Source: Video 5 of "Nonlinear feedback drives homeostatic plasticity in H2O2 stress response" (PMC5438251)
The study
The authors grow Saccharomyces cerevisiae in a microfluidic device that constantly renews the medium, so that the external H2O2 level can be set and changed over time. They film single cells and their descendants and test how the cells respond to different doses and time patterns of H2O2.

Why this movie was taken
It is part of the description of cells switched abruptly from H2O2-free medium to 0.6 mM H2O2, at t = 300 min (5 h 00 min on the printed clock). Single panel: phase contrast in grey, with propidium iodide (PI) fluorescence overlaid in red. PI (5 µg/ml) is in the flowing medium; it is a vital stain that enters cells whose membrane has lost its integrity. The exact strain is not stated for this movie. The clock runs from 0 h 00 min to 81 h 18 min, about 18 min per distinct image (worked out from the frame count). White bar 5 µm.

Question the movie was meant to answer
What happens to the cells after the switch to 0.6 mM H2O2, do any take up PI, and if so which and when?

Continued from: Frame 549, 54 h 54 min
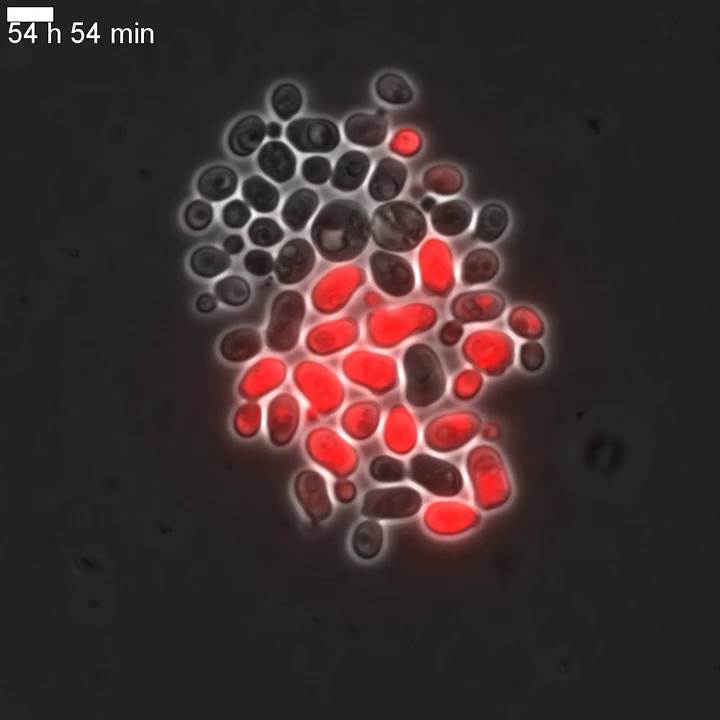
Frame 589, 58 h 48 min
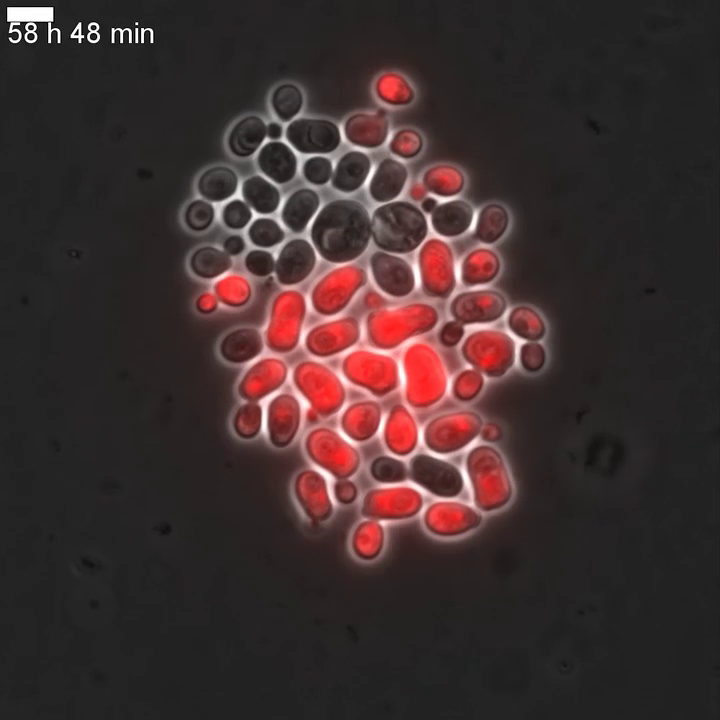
Plasma-membrane failure keeps advancing along the colony's margins and into its remaining gaps, now nearly 54 hours into the peroxide. Eight more cells flood with PI, five by 55 h 30 min and three between 57 h 54 min and 58 h 48 min. One of the last is the weakly leaking central cell: it held out for hours among flooded neighbours, so contact with ruptured cells does not quickly trigger rupture. The lowest cell, by contrast, goes from almost no signal to full staining within 36 minutes.

Two small bodies light up with adjacent flooded cells, again consistent with stalled buds sharing cytoplasm. A lower-left cell instead brightens over hours, perhaps through a widening leak, so not every failure is abrupt.

Most upper-left cells still exclude PI, but several have lost clear vacuole boundaries, and the bright inclusion in the largest has shrunk. The first leaking cell remains weakly stained after 31 hours, so a weak leak does not set a rupture time. Earlier flooded cells continue to dim, and no budding resumes.

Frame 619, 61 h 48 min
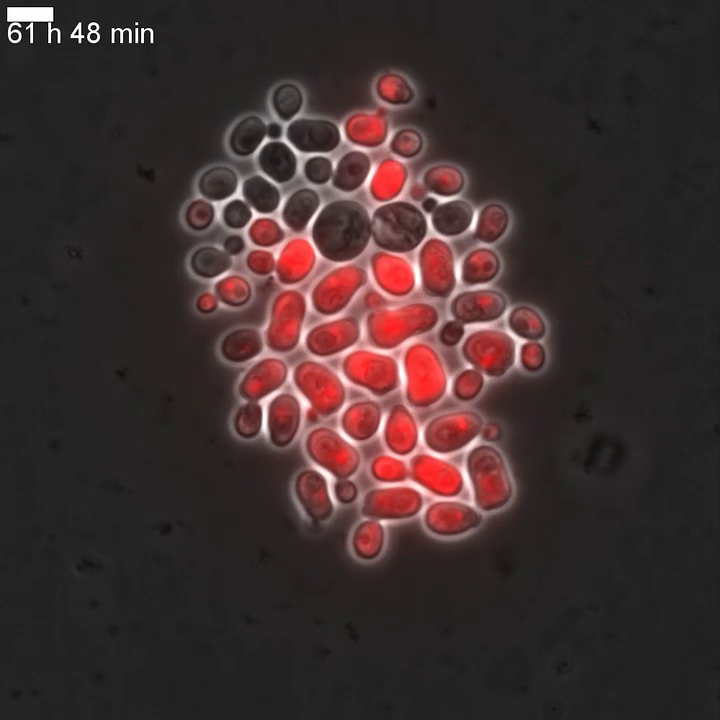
Plasma-membrane failure now fills most of the gaps left in the colony's lower half and moves further into the upper half, nearly 57 hours into the peroxide. Nine more bodies flood with PI in three hours. A small left-of-centre cell goes from no obvious PI to full staining by 59 h 06 min. The larger cell beside it leaks faintly at 59 h 42 min and is flooded by 60 h 18 min, together with a small neighbour.

The last dark pair in the lower group floods together by 60 h 54 min, which suggests shared cytoplasm or closely matched lineage state. By contrast, a small right-edge body floods only after its neighbours had stained, so it was probably already sealed off from them.

Three upper cells, including the largest, lose their remaining bright, crescent-like vacuolar contrast yet still exclude PI, so internal collapse again seems to run ahead of rupture. The first leaking cell remains only weakly stained after 34 hours. Nothing regrows.

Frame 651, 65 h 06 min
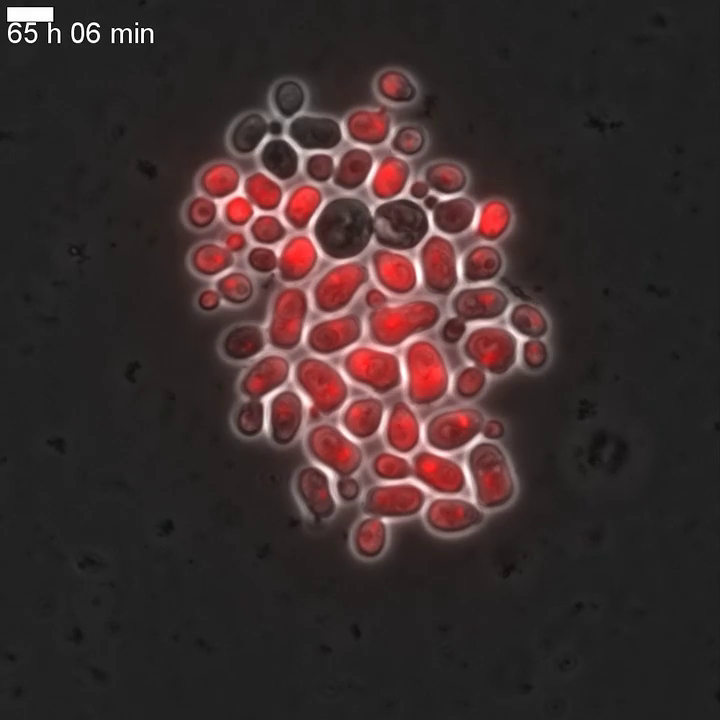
Plasma-membrane failure is now claiming the upper-left cells that had outlasted the rest, 60 hours into the peroxide. Seven more bodies flood with PI: two left-edge cells and a small body by 62 h 24 min, then three neighbouring cells together between 63 h 18 min and 63 h 54 min. The small body lights up with the left-edge cell it touches, as expected if it is a stalled bud sharing cytoplasm. Most of these cells showed little or no PI beforehand, so a long weak leak is not a necessary step. Several upper-left cells had already lost clear vacuole boundaries, which fits collapse preceding rupture.

A right-edge cell takes the other route: it leaks weakly for hours, then floods between 64 h 30 min and 65 h 06 min.

The two largest round cells and a small group at the upper left still exclude bright PI. Large cells may take in less peroxide per volume, but the smaller holdouts show that size cannot be the whole explanation. Earlier flooded cells keep dimming, and nothing regrows.

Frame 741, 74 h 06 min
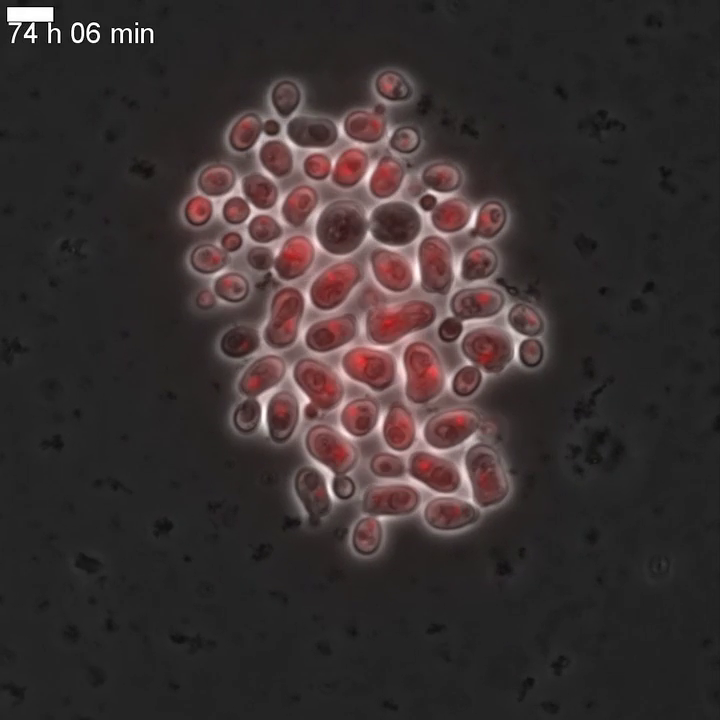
Nearly all the colony's cells have now lost their membrane barrier, 69 hours into the peroxide, and new flooding is becoming rare as few intact cells remain. The cell beside the large round pair floods by 66 h 18 min, with a small body touching it brightening soon after. One upper-left holdout floods at 67 h 12 min together with the small body against it, again consistent with a stalled bud sharing cytoplasm. A small left-edge cell and an adjacent upper pair, all already moderately stained, brighten by 68 h 24 min and about 70 h respectively, so their earlier signal was partial permeability rather than a faded flood.

The second-largest cell kept its bright vacuolar remnant until about 71 h, then lost it by 72 h 00 min, the same collapse seen elsewhere but much later. Both large cells and a few upper-left ones show only faint or modest PI.

Flooded cells keep dimming, and a few small bodies have paled to near-ghosts, suggesting their contents are leaking or degrading. The first leaking cell is still weakly stained after 46 hours. Nothing regrows.

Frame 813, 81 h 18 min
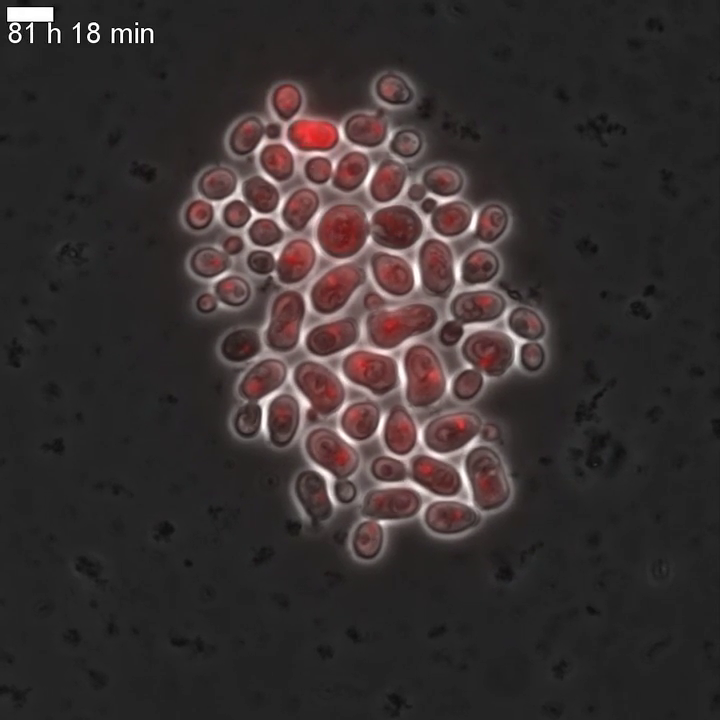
The last clear holdouts now lose their plasma-membrane barrier, completing the colony's collapse about 75 hours into the peroxide. An already leaking upper-left cell floods with PI by 75 h 18 min and the topmost cell by 76 h 30 min. Both large round cells brighten within the same 18 minutes, at 77 h 06 min, the left one, which had been leaking weakly for hours, more strongly. The two touch, so similar lineage state or a shared local condition could explain the timing. The bilobed upper cell is last: it carries only faint signal at 78 h 54 min and is flooded in both lobes by 80 h 06 min, as expected if they share cytoplasm. It had lost its vacuole contrast about 20 hours earlier, so collapse does not set a fixed delay to rupture. It is smaller than the round pair, further evidence that large size alone does not set survival time.

Flooded cells typically lose half their peak PI signal in about six hours, so dim cells are not recovering. Of about 65 bodies, only the first leaking cell never visibly floods, so bright staining is not an obligatory endpoint. Nothing regrows: growth stopped within an hour, while membrane failure spread over more than two days, probably reflecting differences in remaining defences or energy reserves.

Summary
Budding yeast survive peroxide by scavenging it with peroxiredoxins and catalases, which need NADPH; Yap1 induces more of these enzymes, but slowly (known from other work). In peroxide-free medium the cells multiplied from six bodies to roughly 37 by 4 h 12 min, doubling about every 95 minutes and excluding PI. After the switch to 0.6 mM at 5 h, growth more than halved within 24 minutes and stopped by about 5 h 42 min at about 65 bodies, with small and large buds frozen alike. The arrested cells kept remodelling: from about 7 h many had fewer, larger vacuoles, probably by fusion. From about 22 h individual vacuoles collapsed, and PI entry usually followed. The first leak appeared at 27 h 36 min, in a cell that lost a third of its projected area, and the first intense flooding at 43 h 48 min. Flooding surged at 50-51 h in the colony's lower half, moved into the upper half, and reached the last clear holdout by 80 h 06 min. Growth thus failed within an hour, membranes over more than two days.

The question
After the switch the cells stop growing within about 42 minutes, never resume, and all eventually show some PI; 64 of about 65 bodies flood. The colony is still PI-free at 25 h 48 min. A left-edge cell leaks first (27 h 36 min), a right-side cell second (37 h 12 min; flooded 43 h 48 min). The median flooding time is about 51 h in the lower half and 64 h in the upper, where the large round pair (77 h 06 min) and a bilobed cell (by 80 h 06 min) are among the last. The movie answers what, which and when clearly for this colony. It answers only partly when cells die: arrested, PI-negative cells may already be inviable, and in another yeast PI missed most of the loss of colony-forming ability after a peroxide dose (PMC12157429). Without a parallel unstressed colony, it cannot alone prove that peroxide causes the late lysis.

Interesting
First, vacuole collapse often precedes PI entry, by under an hour to about a day. Vacuolar rupture may help kill the cell, or both membranes may fail from lost energy. Vacuolar enzymes are suspects: Pep4 has been reported to degrade nuclear-pore proteins in H2O2-induced death (PMC6206407). The order is fairly sure, the cause unknown. A vacuolar-membrane marker, a pH reporter and an ATP sensor, filmed with PI, would help separate these, as would mutants lacking vacuolar proteases.

Second, weak PI signal can last hours before flooding, and the first leaking cell never visibly floods. This suggests partial permeability distinct from rupture, but autofluorescence or a flood missed between images is possible. That cell may instead have had little RNA left to stain: the vacuolar RNase Rny1 is needed to produce tRNA and rRNA fragments under oxidative stress and may escape the vacuole (PMC3400635). Filming without PI, adding a second impermeant dye, an RNA stain, a strain lacking Rny1, and regrowth in peroxide-free medium would test these.

Third, the lower half mostly dies before the upper, and within each half neighbours flood closer in time than chance predicts, helped by bud-mother pairs. Cell size does not predict survival within either half. The colony grew from two founder clusters, one above the other, so survival time may be partly inherited through shared scavenging capacity or cell state. I am only moderately sure, because local flow could do the same. Lineage tracing across many colonies, with reversed flow and a peroxide sensor, would help decide.

